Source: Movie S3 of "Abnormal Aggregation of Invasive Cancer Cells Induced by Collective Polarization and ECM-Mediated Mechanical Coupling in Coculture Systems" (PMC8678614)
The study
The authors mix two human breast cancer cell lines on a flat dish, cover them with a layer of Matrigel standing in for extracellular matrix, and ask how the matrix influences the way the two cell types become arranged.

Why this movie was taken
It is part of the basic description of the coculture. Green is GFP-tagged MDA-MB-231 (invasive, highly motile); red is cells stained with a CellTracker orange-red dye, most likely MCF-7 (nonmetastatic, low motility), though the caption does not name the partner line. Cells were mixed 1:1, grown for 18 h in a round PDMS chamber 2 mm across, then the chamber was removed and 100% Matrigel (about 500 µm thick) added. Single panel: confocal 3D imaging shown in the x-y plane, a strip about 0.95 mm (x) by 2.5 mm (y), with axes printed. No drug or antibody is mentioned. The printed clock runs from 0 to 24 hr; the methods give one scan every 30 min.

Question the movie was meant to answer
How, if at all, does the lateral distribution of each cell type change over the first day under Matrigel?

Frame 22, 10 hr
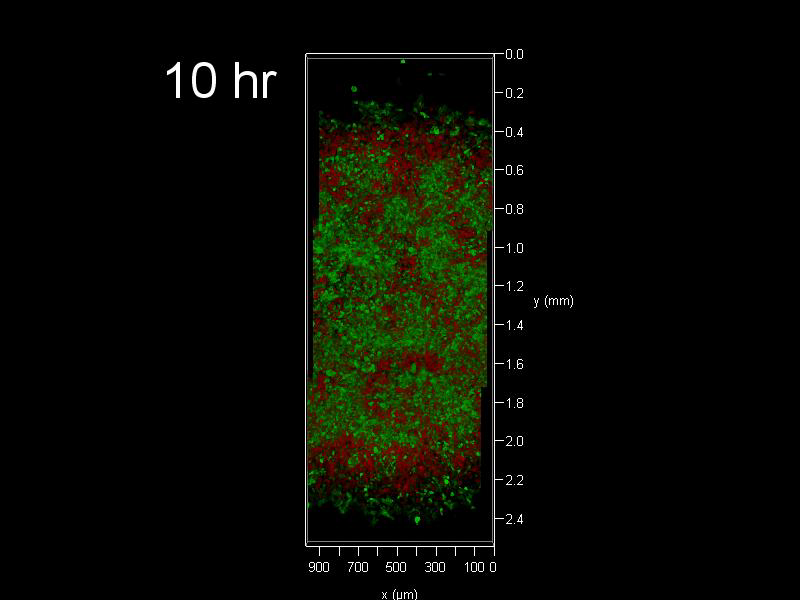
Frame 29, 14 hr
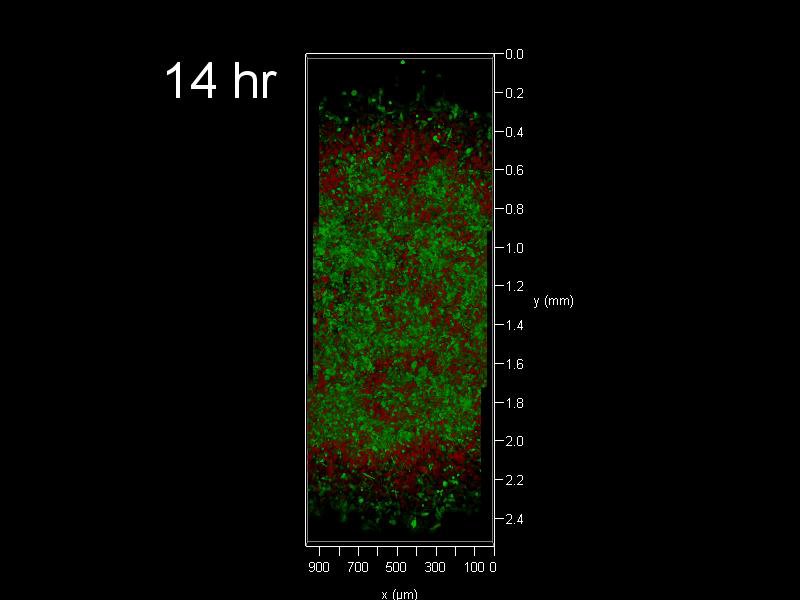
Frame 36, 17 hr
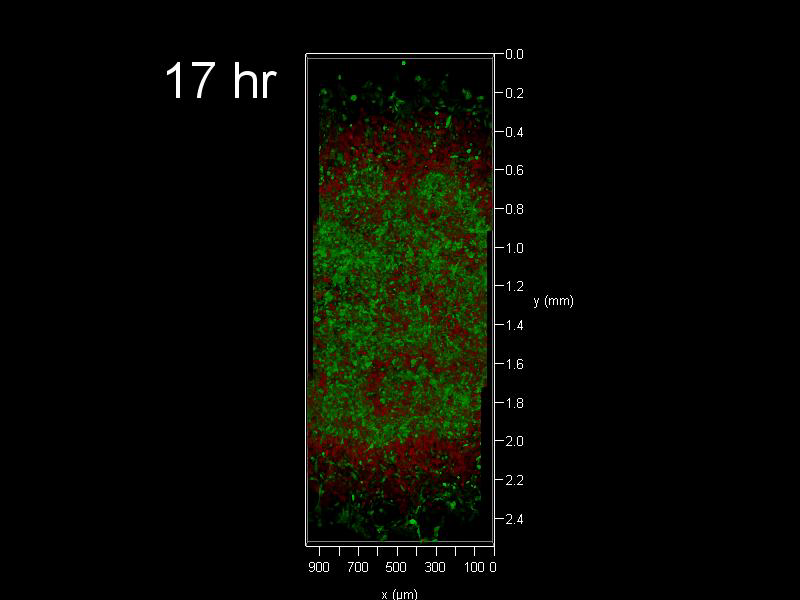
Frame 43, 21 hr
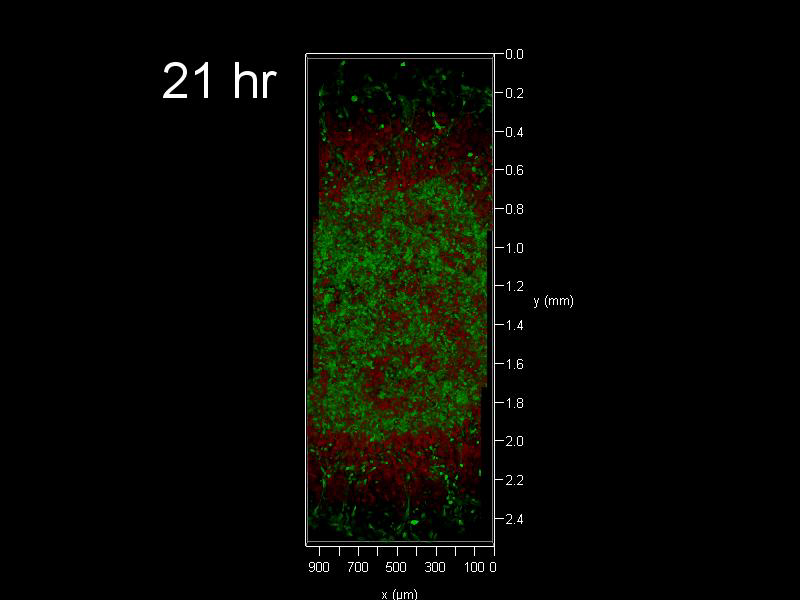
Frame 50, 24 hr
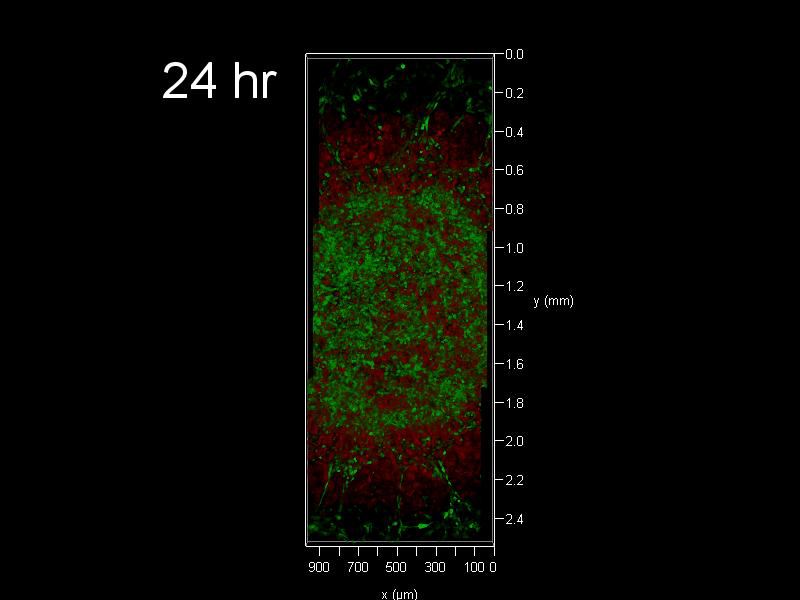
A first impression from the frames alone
The two lines slip past each other: GFP-positive cells stream inward over nearly stationary partner cells. Seen: GFP-positive cells thin out of the bands while the dyed bands stay in place or widen. Notes measured about 9-13 µm per hour inward for GFP-positive cells, against 1-2 µm per hour for outer dyed cells and 4-6 near the core. A steep speed difference between lines in the same x-y region implies weak mechanical coupling, or stacked layers. Inference: partner cells hold the dish while MDA-MB-231 cells ride in an overlying layer connected to the gel, so sorting would come from layer-dependent friction rather than only from lateral adhesion differences.

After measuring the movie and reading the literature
Invasive cells slide inward over nearly still neighbours
Under a Matrigel cover, invasive breast cancer cells near the edge of the central cluster move inward several times faster than the non-invasive cells in the same region, which hardly move further out; in a side-view movie the invasive cells lie higher and the gel moves inward too.

What cannot be tested comes first: no file here measures force, friction or dish adhesion, no control movie exists, and the supplementary figure plotting velocities for this movie could not be opened. Cause is therefore inference.

The slip itself is seen. In the main movie, frames 29-46, MDA-MB-231 (green) moves toward the centre faster than dyed MCF-7 (red) in 7 of 8 overlapping bands with non-overlapping intervals; in the eighth, the outermost upper band, they cannot be told apart. Green keeps about 7.5-9.3 um/h in six inner bands. Red has 3-5 um/h beside the core, below 2 further out, and zero or slightly outward beyond. Red was measured only where no green covers it, and imposed shifts were recovered under the real mask. Both ends move inward, so drift cannot explain it.

It repeats. In S1, a whole disc, green outruns masked red in 10 of 10 windows where green moves inward, 6 with intervals above zero. In S2, a side view, green outruns red in 11 of 12 windows, 6 with intervals above zero and none significantly reversed. That is three recordings, one system; no wider claim is made.

Evidence against a simple picture: red is not wholly still; unmasked red equals green within the core, perhaps as its shadow; outermost green moves outward; and in the sparse outer band green speed is reliable only at short lag.

Layering is seen in S2: green is higher than red in 20 of 20 tabulated windows, though by only about one display row at the outer edge late on. The gel also moves inward. It is faster than green by point value in 11 of 12 windows, but significantly in only 5, so I claim only that the gel is no slower than green. Whether cells pull the gel or the gel carries cells is untested.

The reader's proposal that layer-dependent friction does the sorting goes beyond this. Fig. 3c shows stacking without gel does not aggregate, so a gel-borne pull is needed. Cadherin antibodies speed aggregation, which agrees that lateral adhesion is not the driver.

Most of this is the paper's own conclusion: a green layer above inert MCF-7 serving as a solid-like substrate, with gel pulled inward. What may remain new is the measured speed difference, which qualifies the supplement's word 'synchronized'. The nearest outside case opened is a single MDCK sheet moving inward under collagen.

Tracking nuclei of both lines by depth with gel beads, with MCF-7 attachment weakened, would decide it.

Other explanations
1. Loss of outer GFP cells from view, bleaching or depth exit. For: total green falls about 25% from frames 29 to 49. Against: short-lag translation in 7 of 8 bands, S1 10 of 10, S2 11 of 12 windows. About 5% as main cause; may add to thinning.
2. Rendering artefact, red darkened under green. For: visible. Against: masked test and synthetic shifts. About 5% for the bands; open in the core.
3. Stage drift. Against: both ends move inward, spot drift about 1.3 um/h. Under 2%.
4. Green crawling between reds in one layer. For: heights nearly equal at the outer edge. Against: clear separation elsewhere and green moving with gel. About 10-15%, chiefly outer cells.
5. Differential adhesion alone. Against: antibodies speed aggregation and the effect needs gel. About 5%.
6. Gel recoil carrying cells passively. For: gel point speed above green in 11 of 12 windows, significant in 5. Against: none available; no cell-free gel movie. About 20-25%; compatible with the slip.

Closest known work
Nearest: PMC8678614 (opened, source): same cells, layering, gel-coupling cause and MCF-7 as solid-like base. Left over as new: only a measured speed difference between the lines, which qualifies 'synchronized', and the gel's speed beside it.
PMC4149355 (opened, passages): MDCK sheet under a collagen overlay folds from its periphery and migrates inward, needing integrin-beta1 and Rac1. Same: inward motion under a gel. Differs: one cell type, collagen needed on both faces, no second line left behind.
PMC5006935 (opened, passages): commentary on Pawlizak et al., sorting of breast lines not explained by adhesion. Differs: spheroids, no gel, no slip.
PMC8564056: listing only, not opened; subject related.
Searches on tissue friction and layered condensation found nothing closer; weak evidence of absence.

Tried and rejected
Unmasked red: red about equals green in the core; rejected as shadowed by green but reported as counter-evidence. Masked red in the core: fails its synthetic test. Long-lag green in the outer band: unstable. x-block bootstrap: crashed, wide intervals. S2 percentile edges: confounded by a display change near frame 23. S1 speeds and radii in a check and a check used a wrongly read scale bar (87 and 31 px instead of 154 px) and are withdrawn; a check replaces them. A check crashed after giving the correct bar. S2 outer windows with intervals tens of um/h wide are counted but not used as support.

